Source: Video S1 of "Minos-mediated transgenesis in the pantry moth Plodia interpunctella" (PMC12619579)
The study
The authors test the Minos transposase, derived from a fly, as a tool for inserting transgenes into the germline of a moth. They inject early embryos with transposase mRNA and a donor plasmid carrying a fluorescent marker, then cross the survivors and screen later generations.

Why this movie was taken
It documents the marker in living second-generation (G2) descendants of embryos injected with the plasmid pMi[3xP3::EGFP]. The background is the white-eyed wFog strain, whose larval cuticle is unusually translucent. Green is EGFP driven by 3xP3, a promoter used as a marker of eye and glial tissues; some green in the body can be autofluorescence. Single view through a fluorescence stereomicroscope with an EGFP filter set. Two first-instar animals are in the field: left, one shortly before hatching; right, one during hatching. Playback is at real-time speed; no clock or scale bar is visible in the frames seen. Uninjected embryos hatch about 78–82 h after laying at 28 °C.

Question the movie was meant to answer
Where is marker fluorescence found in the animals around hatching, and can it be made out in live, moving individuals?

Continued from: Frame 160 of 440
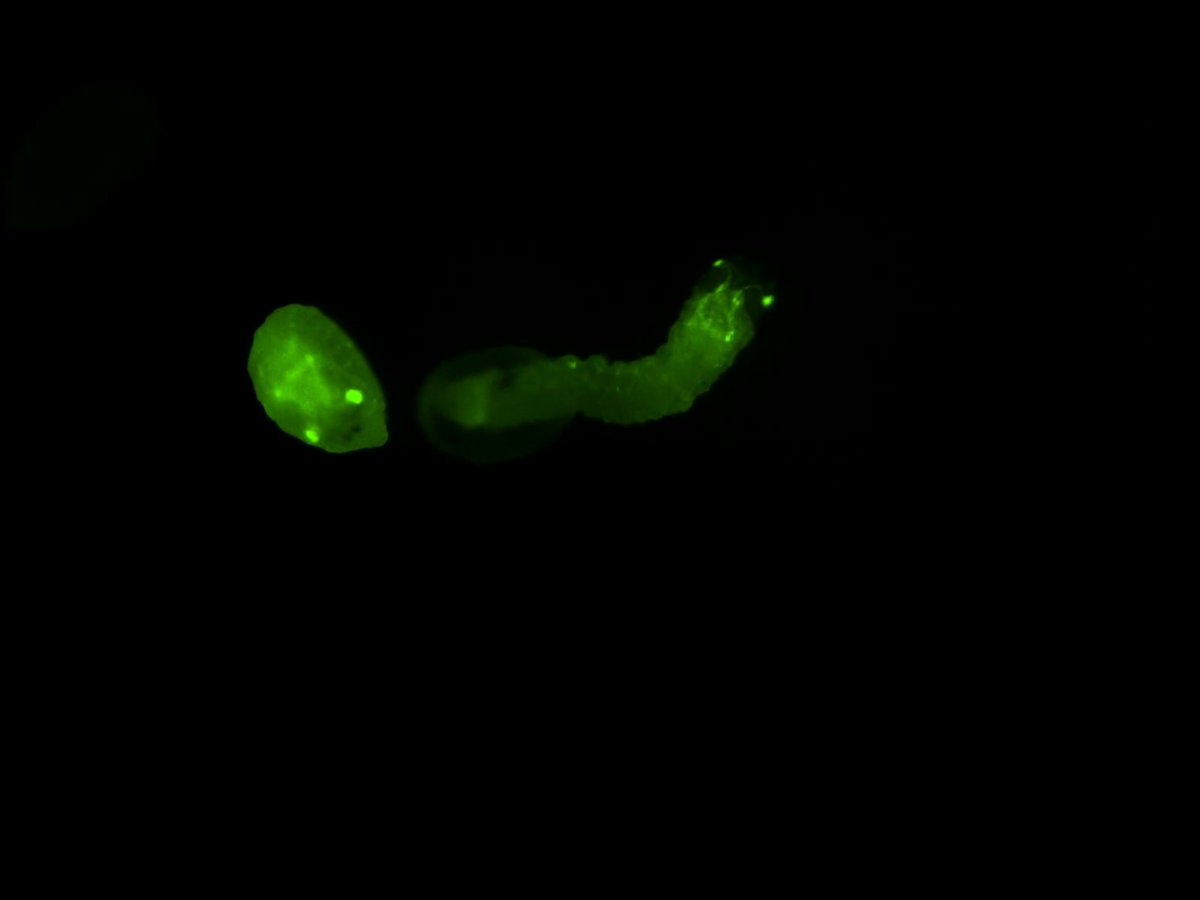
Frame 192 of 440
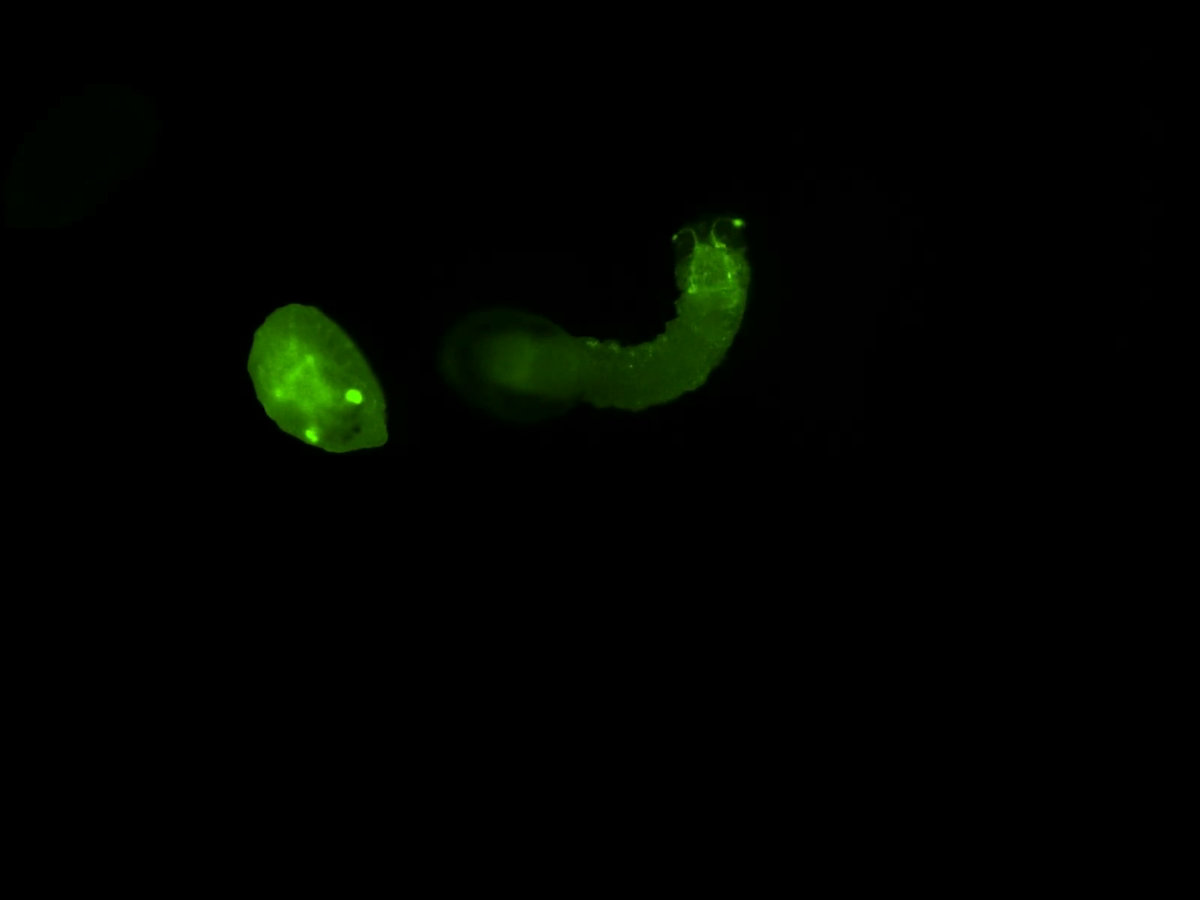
The hatching larva briefly reaches farther outward, then swings its front end back and bends its trunk almost to a right angle. Longitudinal muscles on the inner flank are probably shortening, because the cuticle there gathers into folds while the outer flank stays smooth. The chorion and abdomen are drawn forward together with little extra trunk exposed, so the yielding anchor still absorbs the pull.

The front end rolls as it bends. The inner stemma fades to a dim tip and partly returns, while brightness at the strands' rear ends shifts from the outer side to the inner. Viewing angle explains both changes better than altered expression. Rounded outlines appear briefly on the outer flank behind the head, possibly folded thoracic legs or cuticle folds.

The rear cross-link now spans nearly the trunk's width at an apparent segment border. I would therefore revise the earlier glial reading: part of that framework may be cuticle, though the strands still join the eye processes.

The unhatched sibling remains still.

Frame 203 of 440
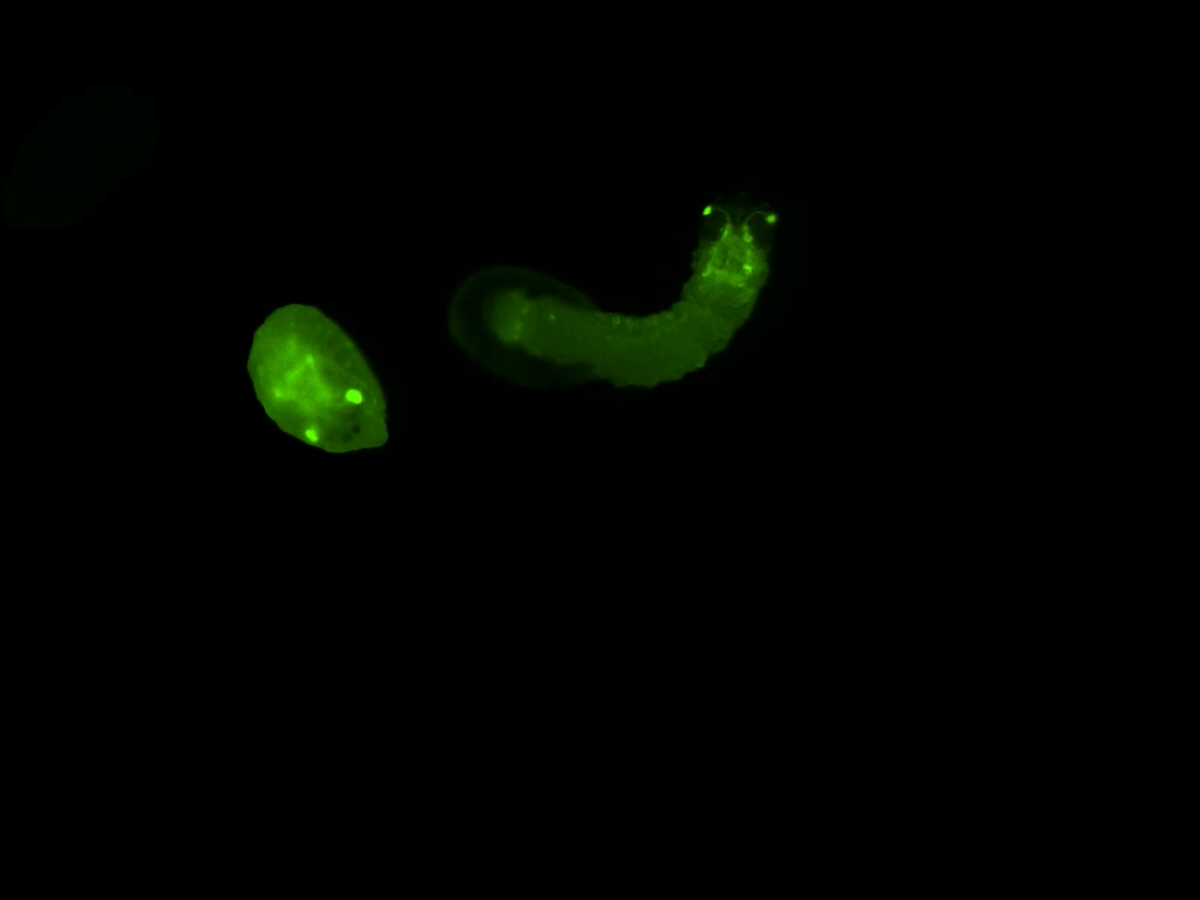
The hatching larva starts to open its right-angle bend, extending its head forward and then turning it outward, probably as inner-flank muscles relax and those opposite shorten. The abdomen and chorion swing together toward the concave side, fastest at the end, so the held rear still moves with the shell. The distance from shell opening to head barely grows, so there is little exit.

The swing brings the abdomen into sharper view within a roomy shell: its rear end lies clear of the far wall, and a gap opens along one flank. Loose packing helps explain why the shell yields and tilts when the larva pulls.

The inner stemma regains brightness as the head rolls level, ending nearly matched with its partner, as rotation predicts. Behind it, the sharp rear cross-link broadens and breaks into patches while the paired strands persist. That favours a cuticle fold for part of it, though focus may contribute.

The unhatched sibling remains still.

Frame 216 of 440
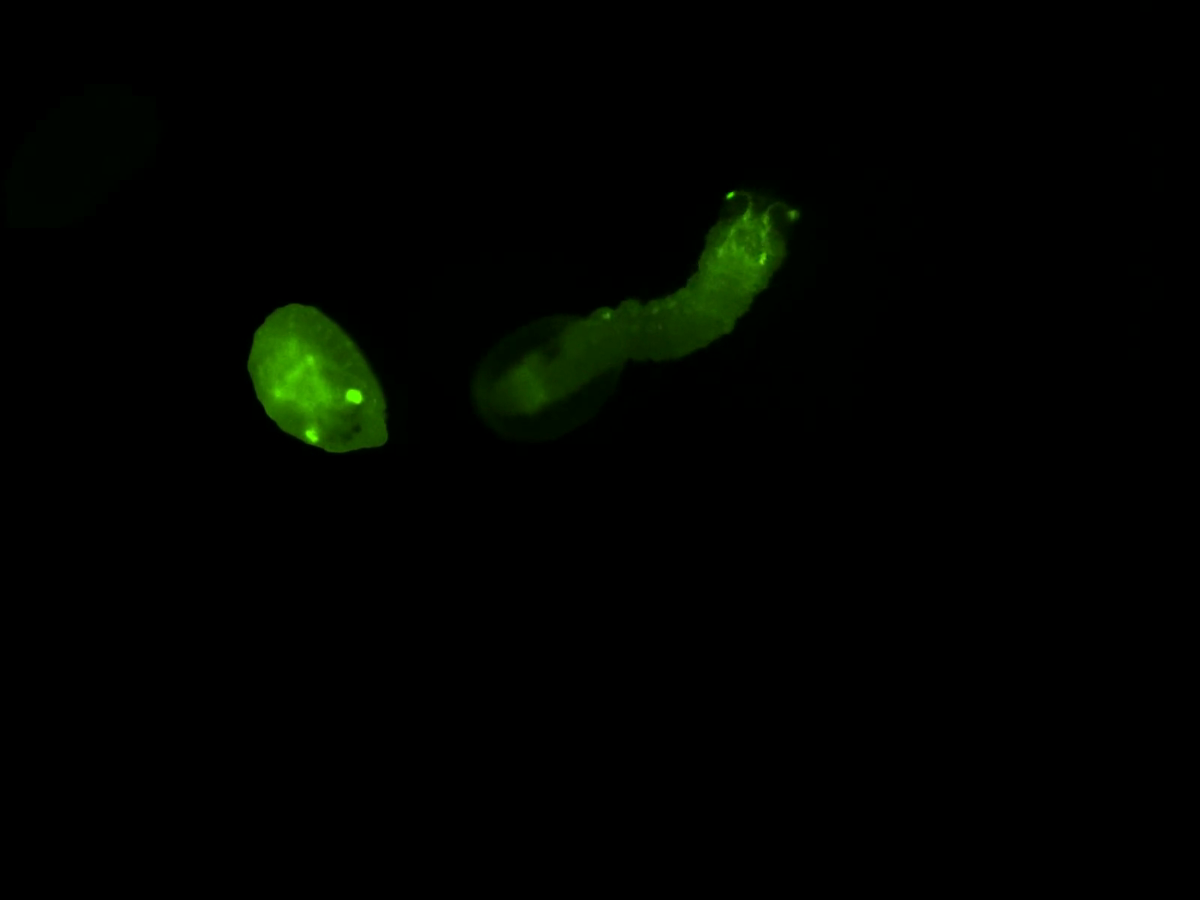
The hatching larva swings its rear end through the opposite arc to last time, opening the right-angle bend into a shallow S. The head stays nearly in place at first while abdomen and chorion swing together toward the convex side, fastest midway; only then does the head reach forward. Longitudinal muscles near the shell mouth probably shorten on the formerly outer flank, since the trunk now indents there and bulges in rounded folds opposite. For part of this move, the front body is the steadier end and the shell-bound rear is carried.

A bright spot on the flank stays just outside the shell opening, so the larva gains little if any exit. The dark patch in the abdomen ahead of its brighter rear band returns and ends as a flank notch. It also opened when the rear last swung this way, so it is probably a crease that forms or is exposed with this bend.

One stemma dims and partly recovers as the head rolls. The rear cross-link fades while the eye processes and paired strands persist, further favouring a fold or focus effect for it. The unhatched sibling remains still.

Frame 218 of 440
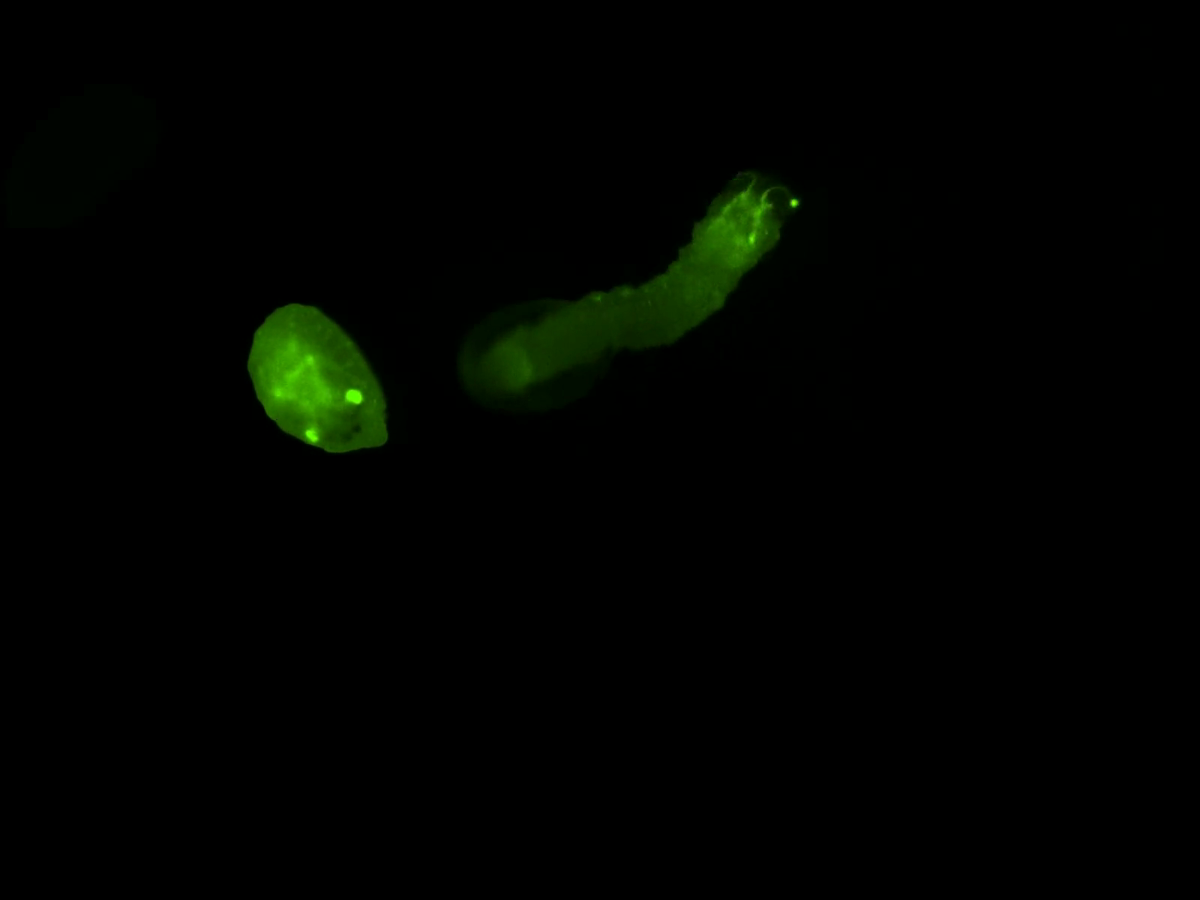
The hatching larva straightens its trunk and reaches forward, opening the shallow S while rolling its front end. Inner-flank muscles are probably relaxing as internal fluid pressure and the opposing muscles extend the body. The rounded folds on the flank near the shell mouth flatten steadily, as expected of soft cuticle released from compression. The abdomen and chorion are carried together sideways and slightly back, and the bright flank spot keeps its place at the shell opening, so the larva gains length outside mainly by unfolding rather than by pulling free.

The abdominal notch smooths away as the trunk straightens, which supports its reading as a crease.

The roll reduces one stemma from a bright spot to a dim tip and then hides it, while its partner sharpens. The fading eye's process narrows into a tight arc and the other opens into a wide loop, so viewing angle, not EGFP loss, explains the change. Both processes still lead into their strands, and one strand's bright rear end persists.

The unhatched sibling stays still.

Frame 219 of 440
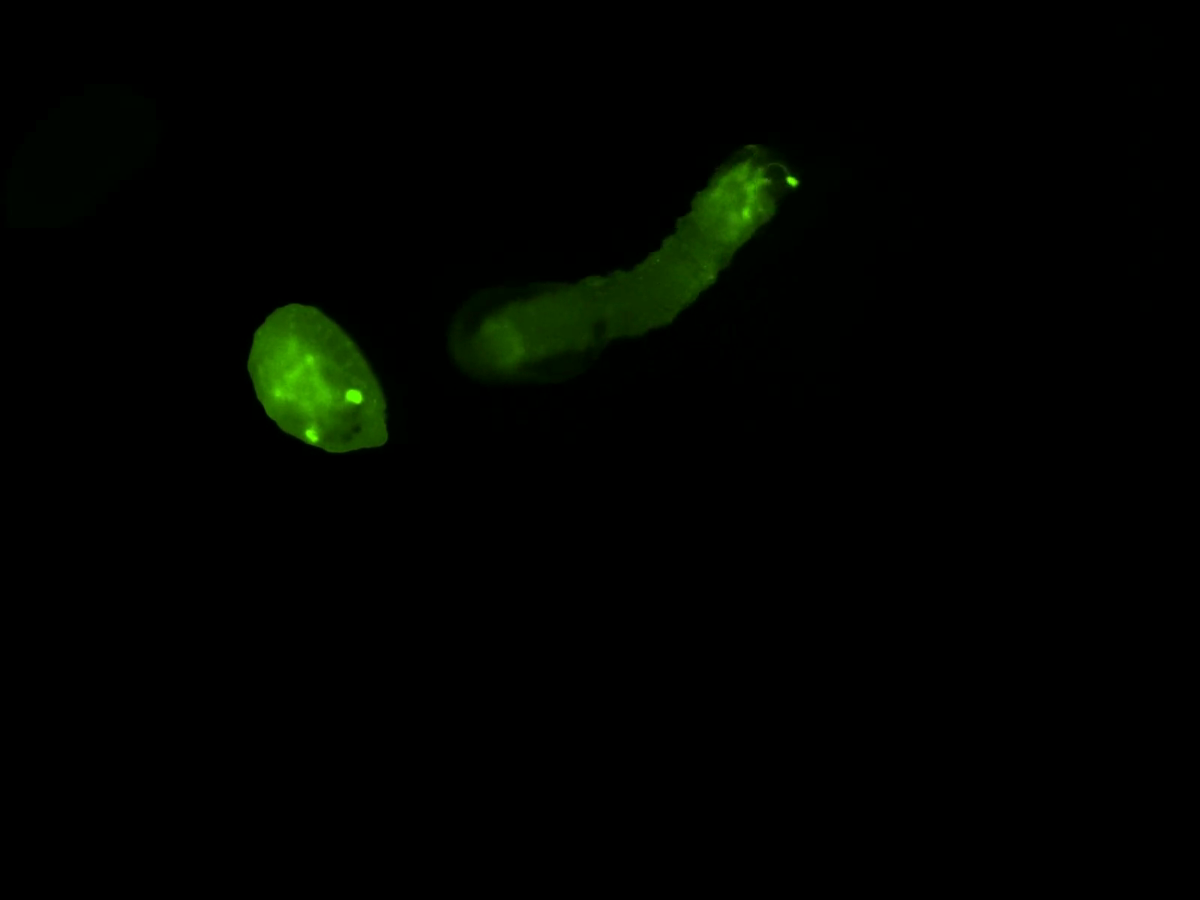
The hatching larva jerks its whole body sideways and slightly re-bends its trunk, in the largest single-frame movement so far. Head and shell-bound abdomen both shift toward the concave flank and the mid-trunk follows less, so the curve deepens by about 5°. Longitudinal muscles on that flank are probably shortening, since its segment borders stand out as a row of scalloped folds while the outer flank stays smoother. The rear keeps its place within the chorion, and the trunk outside is only slightly longer, so the quick move again drags the loose shell along rather than freeing the abdomen.

The rounded folds near the shell mouth flatten, and a dark mark appears on the opposite flank there. The rear trunk therefore seems to roll with the swing, bringing a crease or shadowed fold into view.

The strand on the hidden eye's side blurs into the general glow and its process is only faintly visible, through further roll, tilt or defocus. The visible stemma stays bright, and its loop and the strand's bright rear end move together with the front of the body. The marker therefore stays readable during fast movement, although one view cannot show both sides equally.

The unhatched sibling remains still.

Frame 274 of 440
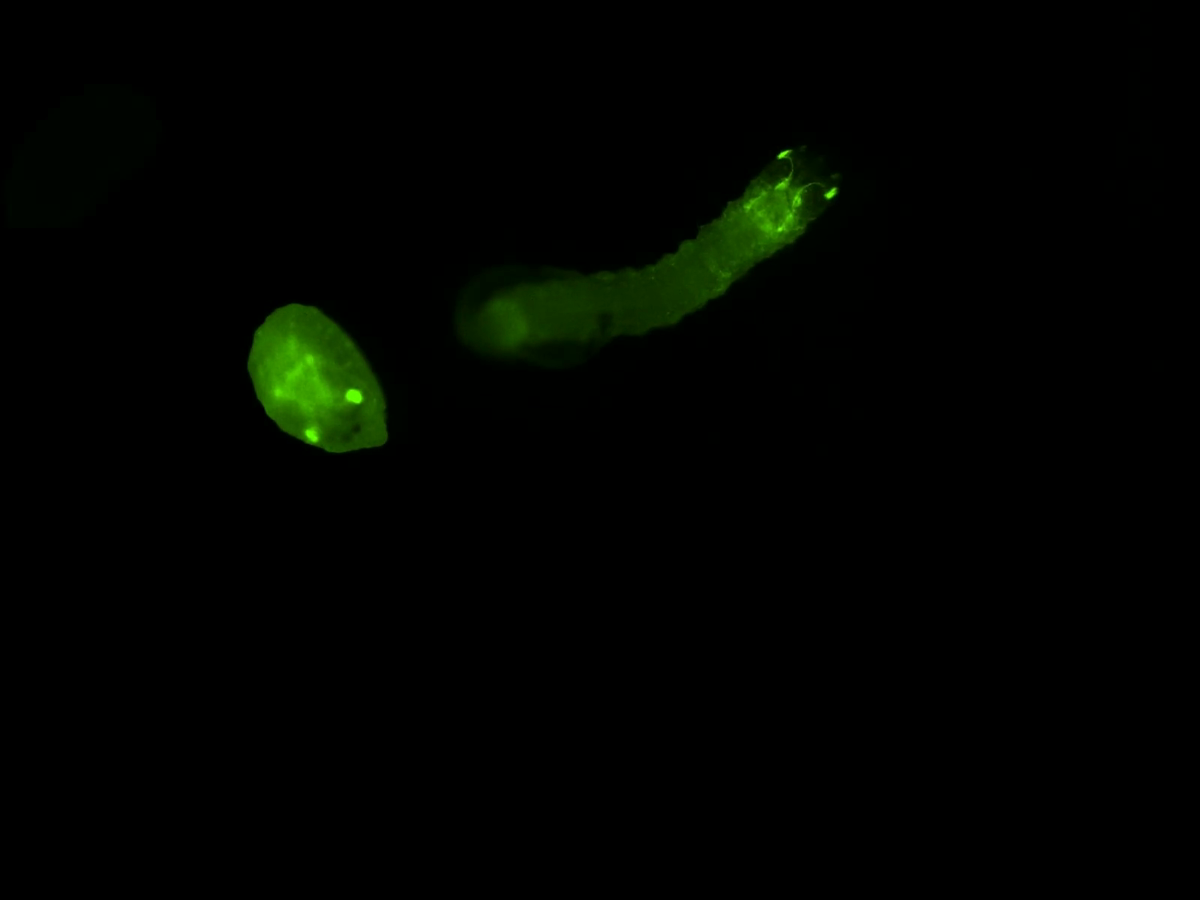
The hatching larva swings its front end outward and opens its trunk, then brings the head partway back and almost stops moving. Opposing trunk muscles probably reach a balance that holds this gentle curve. The abdomen and chorion swing together during the first fast phase, then stay put. The dark mark on the flank remains at the shell mouth, so the longer reach again comes from unbending, and the pause probably separates bouts of effort.

The hidden stemma reappears almost at once as the head swings outward, dims again at the end of the swing, and reaches full brightness as the head comes back and rolls level. Such reversals within a few frames confirm that its loss was due to viewing angle. In the near-still larva, each eye process ends in a thickened EGFP-bright knot at the back of the head, and the strands diverge from these knots into a patchy mesh. This fits stemmatal nerves meeting brain-associated tissue. The mesh persists through the hold, so a brief crease cannot explain all of it; glia are plausible but unproven.

The unhatched sibling remains still.

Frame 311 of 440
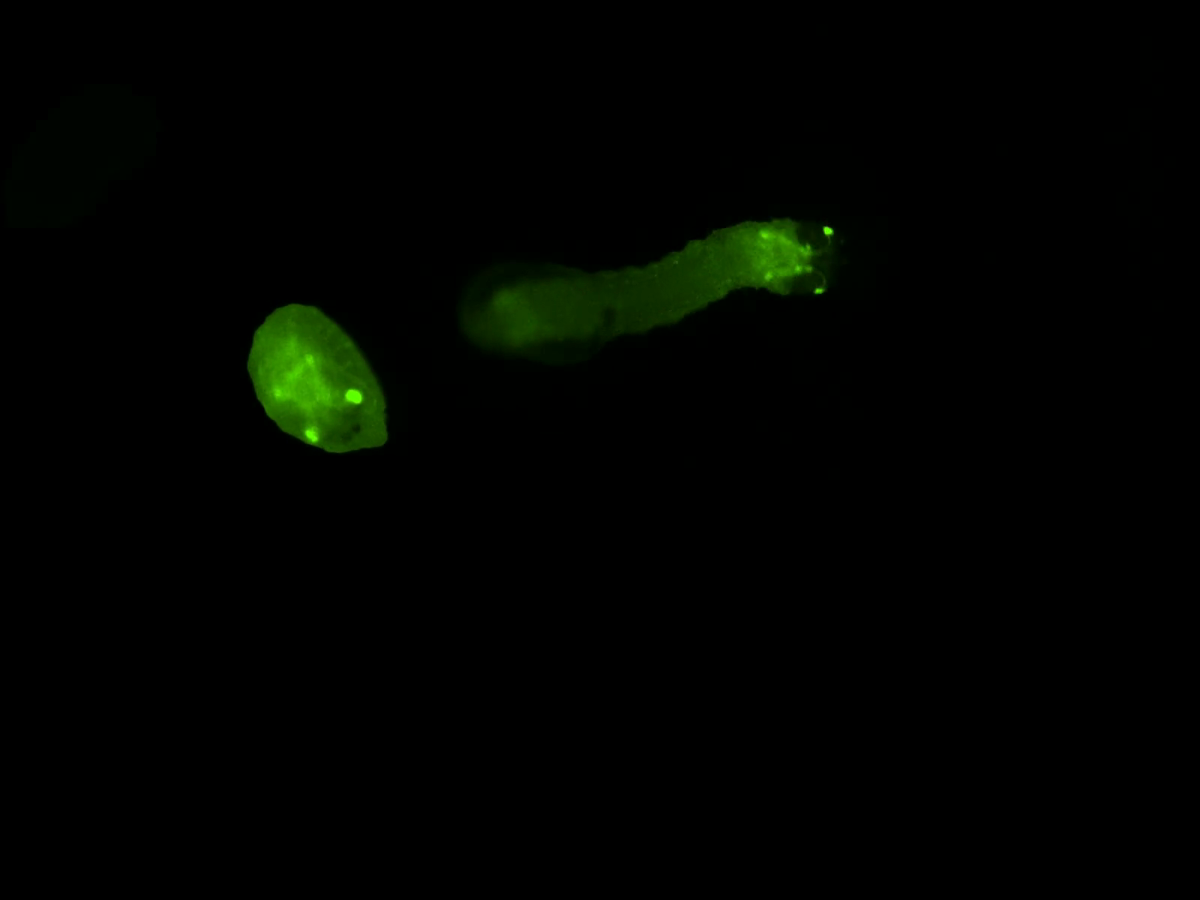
The hatching larva holds its gentle outward curve with only slight sways, then folds its front end back toward the opposite flank, fastest at the end. Longitudinal muscles there are probably shortening in the thorax, because the flank indents behind the head while the rear trunk keeps its original curve, leaving a shallow S. The abdomen and chorion barely shift, and the dark mark stays at the shell mouth. Unlike many earlier swings, this bend loads the anchor little and gains no exit, fitting local control of segments rather than a whole-body pull.

Both stemmata remain visible as the head turns, although one eye's process becomes fainter. The mesh resolves into two knots at the base of the head and two bright rear patches, all moving as a unit. Keeping this paired layout through both hold and bend favours internal tissue over chance folds; brain-associated glia or neurons remain possible.

The unhatched sibling stays still, with both eyes steadily marked.

